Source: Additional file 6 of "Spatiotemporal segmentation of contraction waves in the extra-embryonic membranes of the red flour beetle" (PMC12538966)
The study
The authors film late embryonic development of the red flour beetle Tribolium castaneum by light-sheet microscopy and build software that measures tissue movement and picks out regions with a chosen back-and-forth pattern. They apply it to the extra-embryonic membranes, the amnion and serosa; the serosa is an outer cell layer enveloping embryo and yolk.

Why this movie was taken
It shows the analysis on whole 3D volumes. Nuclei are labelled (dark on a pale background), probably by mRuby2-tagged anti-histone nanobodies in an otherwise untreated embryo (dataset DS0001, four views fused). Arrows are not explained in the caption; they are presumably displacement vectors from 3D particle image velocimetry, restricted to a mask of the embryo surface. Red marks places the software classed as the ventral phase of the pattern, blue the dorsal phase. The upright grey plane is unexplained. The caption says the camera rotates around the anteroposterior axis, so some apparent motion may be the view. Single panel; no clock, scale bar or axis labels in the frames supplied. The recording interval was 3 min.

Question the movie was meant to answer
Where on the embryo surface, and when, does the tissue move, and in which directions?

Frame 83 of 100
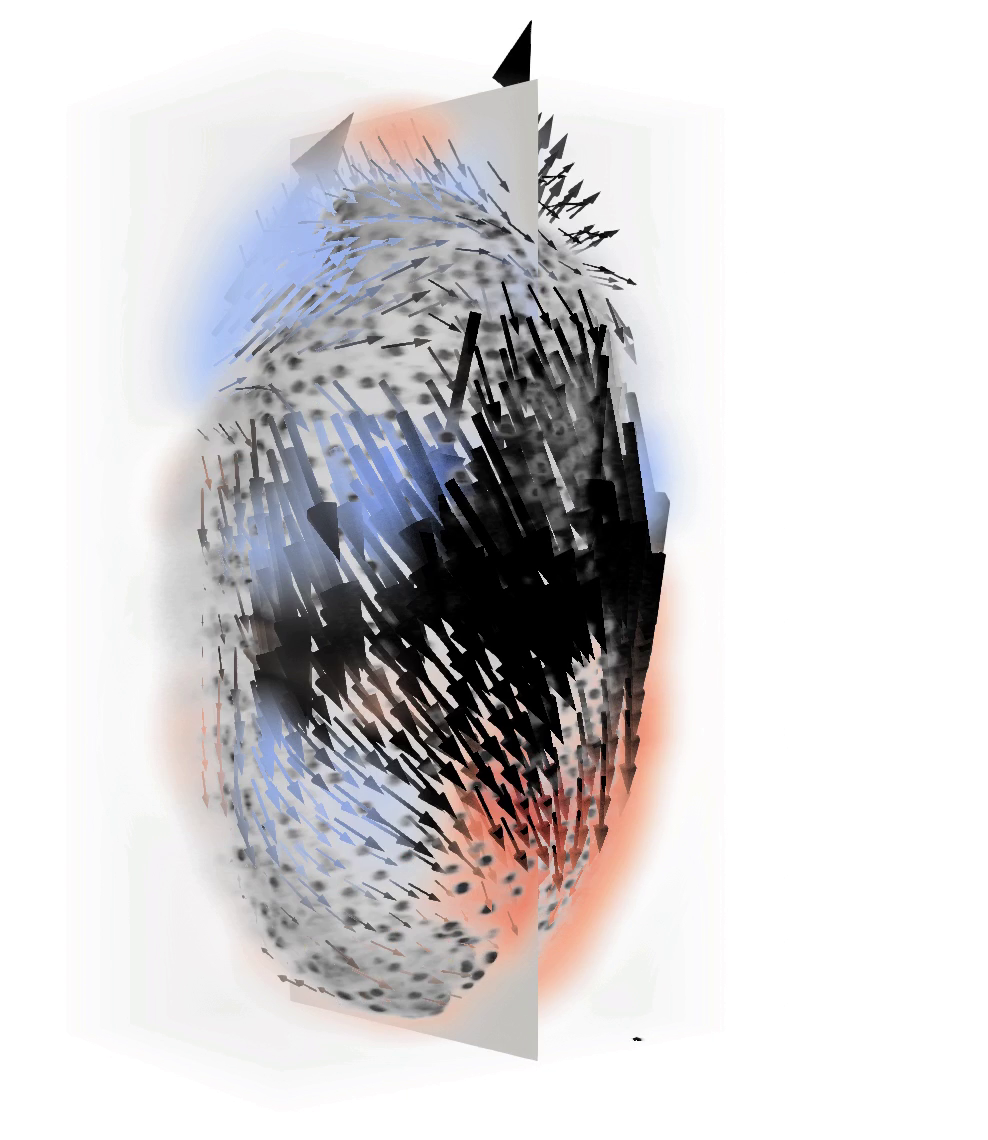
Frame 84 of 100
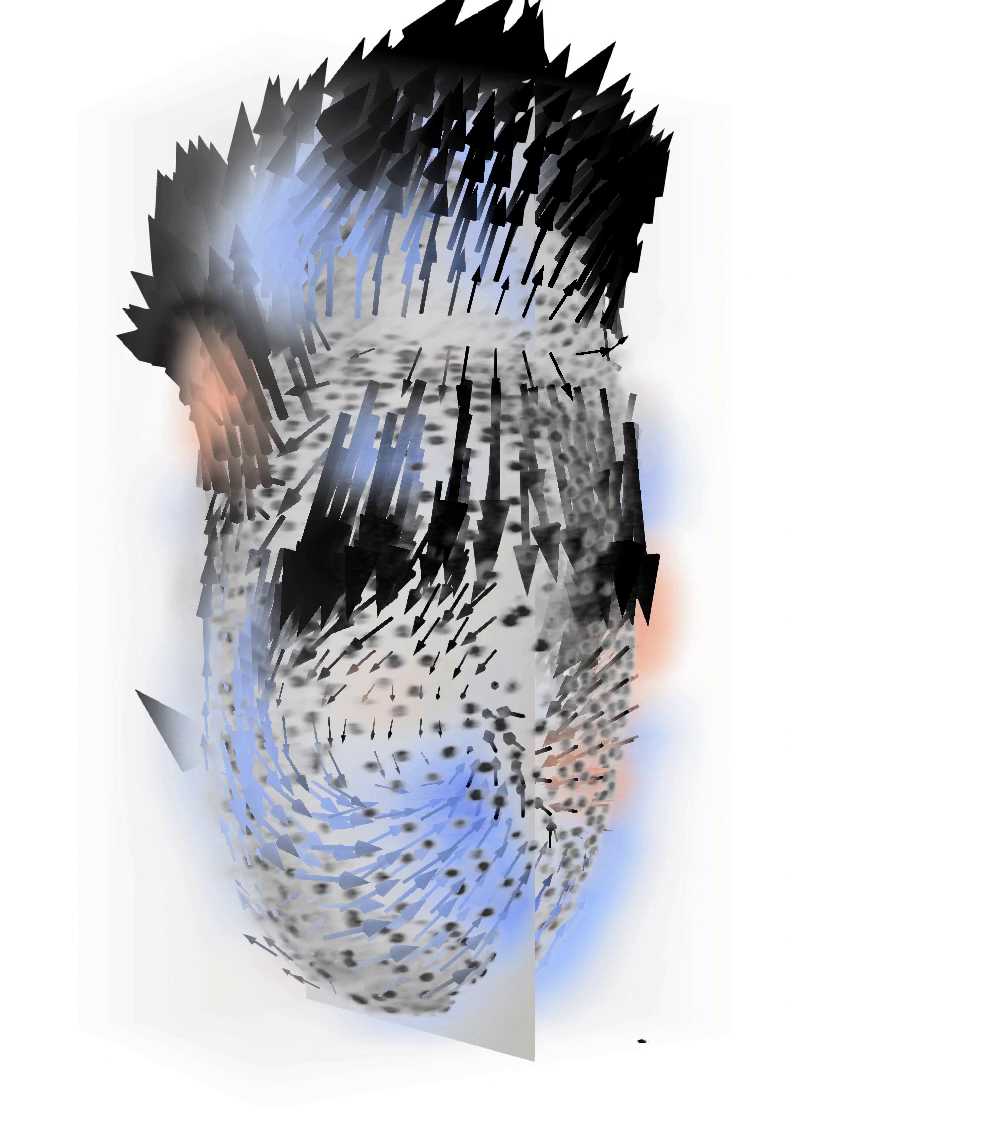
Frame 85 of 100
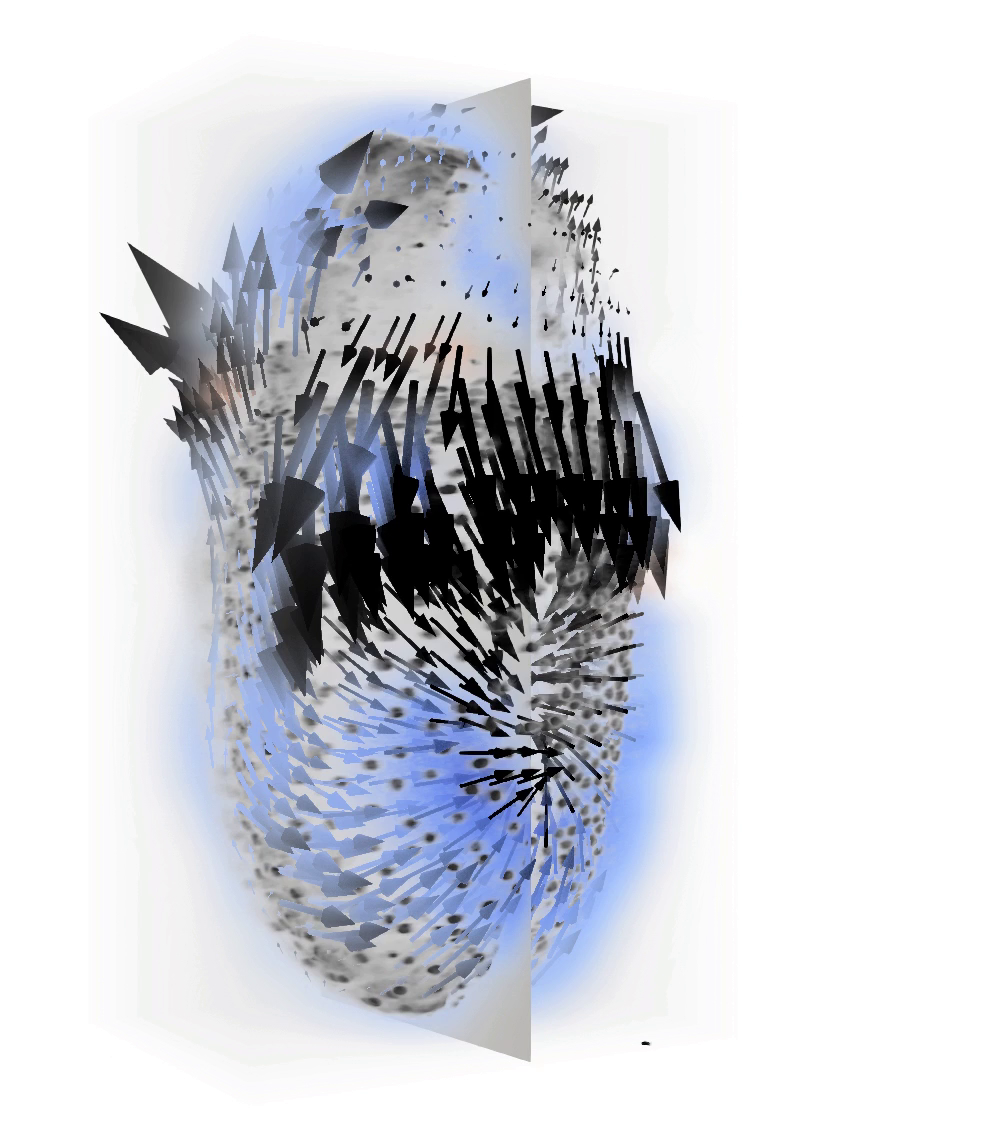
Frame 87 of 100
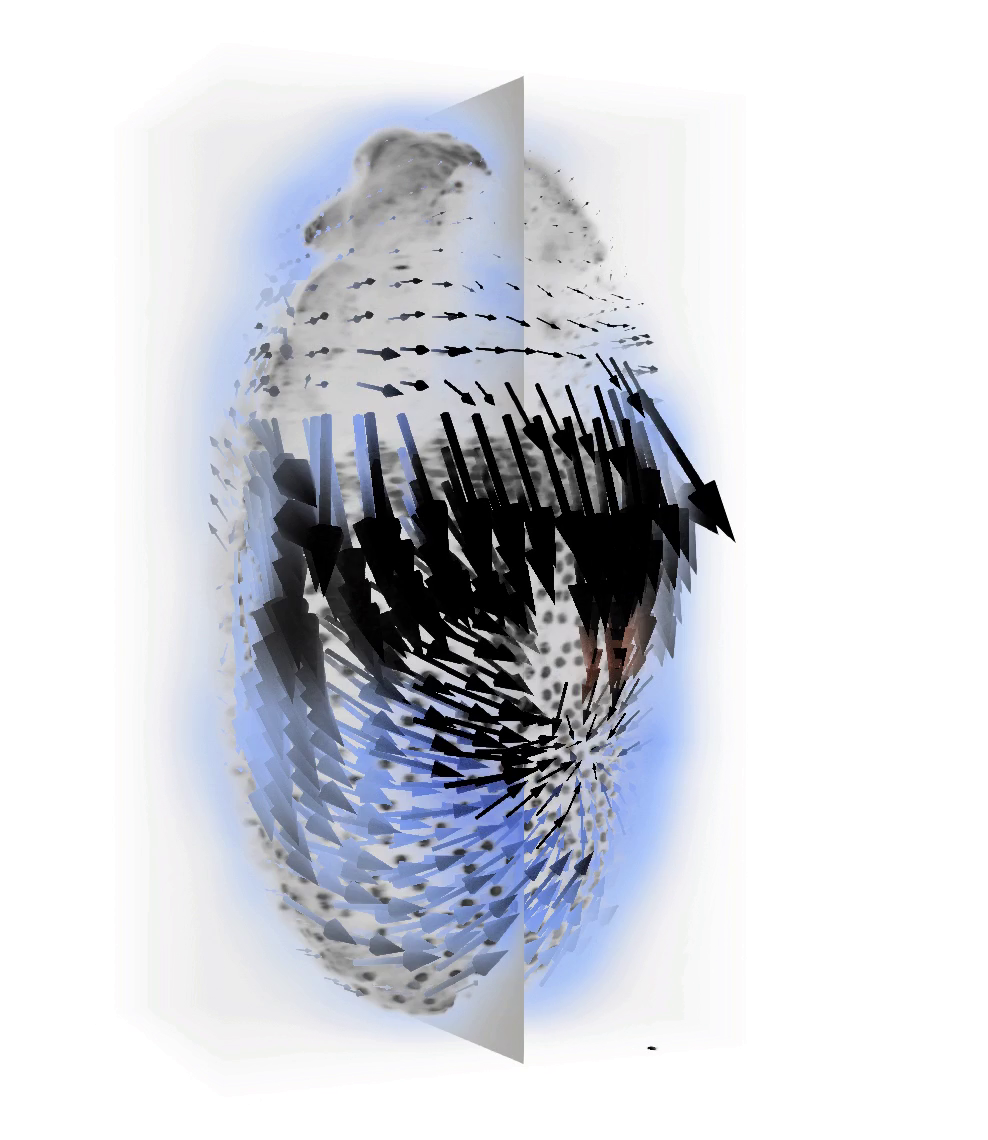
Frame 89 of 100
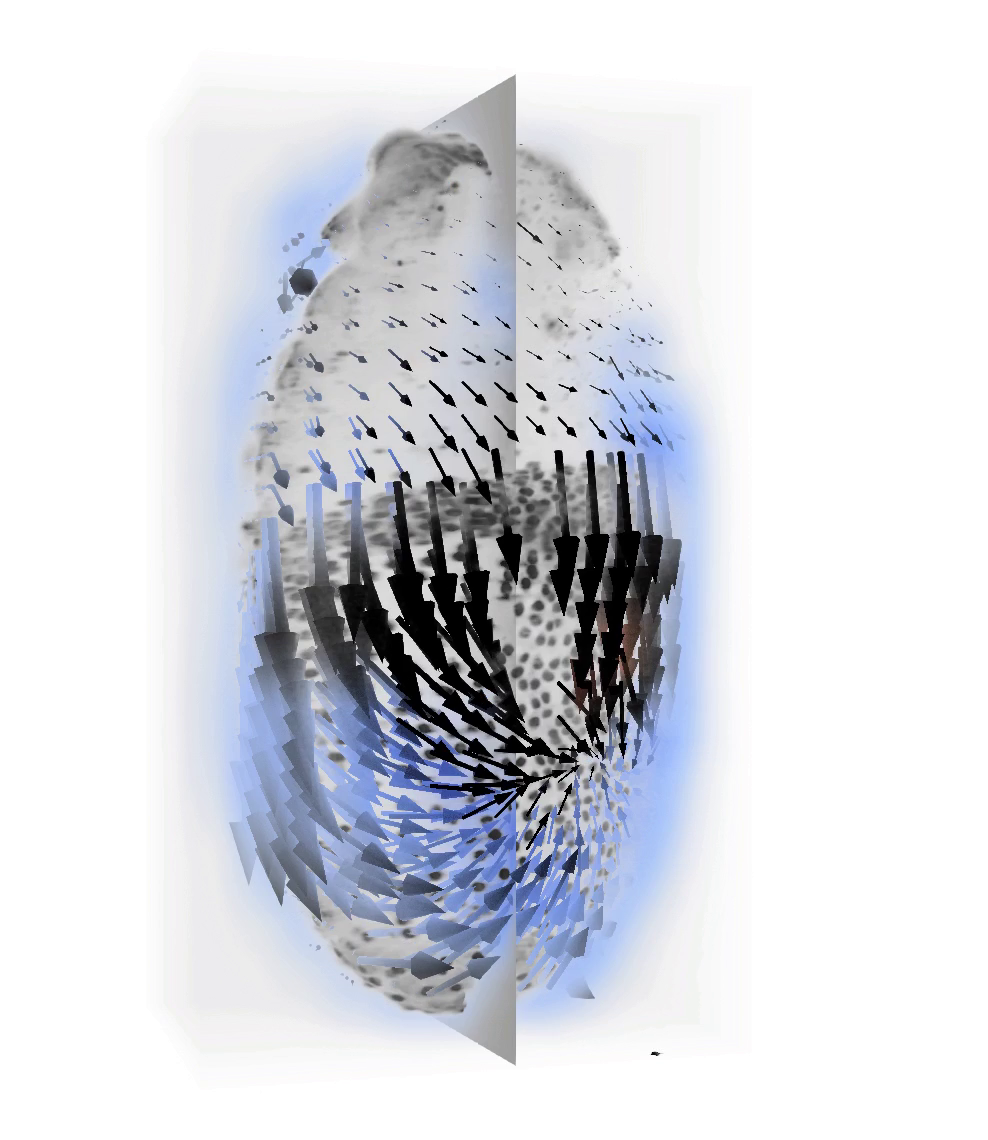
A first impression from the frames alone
Withdrawal runs as two abrupt releases separated by steady hauling, as if the contracting rim slips off each end of the embryo in turn. Seen: the sheet is displaced violently at frames 83-84 and the head springs toward its pole. The edge then retreats fairly evenly through frames 85-91. At frames 92-94 the field changes within about one sample: anterior tissue reverses headward, the tail moves tailward, and the serosal sheet leaves the abdomen and moves headward. Inference: a contracting rim on a curved body can move stably until it passes a geometric limit and then snap, like a cap sliding off. The second release would then need no new contractile signal. A separate late tear or loss of posterior attachment would look similar.

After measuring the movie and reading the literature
Beetle membranes come off in two jerks
In one filmed beetle embryo the surrounding membranes came off in two jerks, one as they tore open at the head and one about half an hour later as the sheet left the tail; the tail snap was already described in 2016, and what sets it off is untested here.

Nothing in these files tests the cause of the second jerk, and everything measured comes from one embryo with one head event and one tail event.

Late in development the beetle embryo sheds two covering membranes, the serosa and the amnion. They open near the head and are hauled over the back into a compact mass. The first reader saw two abrupt episodes with quieter movement between, and proposed a contracting rim slipping off each end in turn.

The two-step timing is real in this embryo (1 of 1). It appears in the authors' raw four-view movie, which has no arrows or camera motion. Tissue speed on the left side is about 10 px per 3-min frame at the head event, 4-5 between and 11 at the tail event, then 3; frame differences agree. The middle is not steady everywhere: the dorsal edge slows while the right-flank edge speeds up in its last steps. The tail event takes about two frames, right side before left.

The head event is rupture. A rim growing from a small hole to full girth cannot be driven by its own shortening (inference), so the 'each end in turn' idea fails there. The tail event looks like a snap off the pole: the body is narrowed under the sheet at y 350-400 and widens afterwards, the legs recoil 7.5 px tailward and the dorsal edge reverses headward. Width further back does not recover. I first took nuclear packing as showing no new contraction at release. A detector check overturned this: the first detector had reached its floor, and a finer one shows a step from 107 to 169 nuclei across release. Passive collapse and a new contractile pulse both fit that. The timing, about nine frames after rupture, is also within the spread of wave intervals, and the authors say waves continue after rupture. Rotation is not the cause; a tear is not seen but was not tested quantitatively.

The source paper plots the timing at two points (Fig. 1C), but I found no discussion of a second release. The tail event is known: Hilbrant and colleagues (PMC4786423) described, in this species, the edge squeezing and then rapidly clearing the abdomen, 'snapping over the abdomen', and slow withdrawal without a serosa. New here are only a whole-body speed profile, opposite rim trends and the recoil, in one embryo. Second-scale imaging with myosin labelling in several embryos would decide between passive release and a pulse.

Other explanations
1. A new contractile pulse, perhaps a post-rupture contraction wave, triggers or helps the tail release: about 0.35. For: nuclear packing steps up at release; frame-difference peaks near 58, 69, 72, 79, 87 and 96 put the release about 9 frames after rupture, within the 3-11 frame spread of earlier intervals; the paper says waves continue after rupture at similar frequency; the serosa contracts autonomously. Against: the paper's segmentation finds only one post-rupture wave, starting at rupture and fading by then. Packing barely changes during the pre-rupture waves, so this measure cannot exclude a wave. Overlaps with the main explanation.

2. A late tear or loss of a posterior attachment: about 0.12. For: 3-min sampling could hide it. Against: no hole or fragments seen by eye at 95 in one embryo. No quantitative tear test was possible.

3. Rotation or relocation of the embryo as the cause: under 0.05. The leg region moves 0.4 px or less sideways at 94-96. The 7.5 px tailward shift is real but small beside the rear serosal edge on the dorsal midline, which moves tens of px (529 -> 491 -> 469 at 95-97).

4. Camera rotation, arrow scaling or splice: under 0.03. Both events are in the raw projections.

5. Embryo muscle movement frees the tail: about 0.05. Not excluded at 3-min sampling.

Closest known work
NEAREST: PMC4786423, Hilbrant et al. 2016 eLife, opened (text only). SAME: same species; short anterior rupture, then serosa-driven withdrawal; squeezing of the abdomen as the posterior edge clears the pole; a 1-minute track segment bracketed within a 6.7-h track; 'snapping over the abdomen', said to resemble other species (Patten 1884, not opened); slow withdrawal without squeeze after Tc-zen1 RNAi; a constricting 'belt' after Tc-zen2 RNAi. LEFT AS NEW, one embryo: a whole-surface fast-slow-fast speed trace, opposite trends of dorsal and flank rim, and the 7.5 px leg recoil with rim reversal; none were found in the passages read.

PMC3828757, Panfilio et al. 2013, opened. Rupture under the head, contraction to the dorsal centre, about 15-fold loss of serosal area; no two-jerk description in the passages read.

PMC12538966, source paper, opened. Plots velocity at two points only.

Abstracts seen, not opened: PMC4117572, PMC9574642, PMC9574626, PMC12705995.

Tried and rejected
Nuclear packing as evidence against a new contraction: withdrawn. The coarse detector has a floor near 8.5 px on synthetic grids; the fine one shows a step (107 -> 150 -> 169), though its own floor is near 7 px; the finest detects noise in sparse frames. Dense serosal area rises smoothly (20,536, 26,119, 27,060 px at 93-95), but wide-threshold area falls at release (51,350, 46,254, 36,948 at 94-96), so the two area measures disagree about a step. Width at y 310: threshold-dependent, dropped. Width at y 425-475: mixed, no recovery in a check, dropped. Main-movie arrows as velocity: dropped. Automatic rim tracking on the left ventral strip and the right posterior rim: unreliable, not used. Rotation as the cause: rejected. The movies as independent repeats: rejected, all are DS0001.

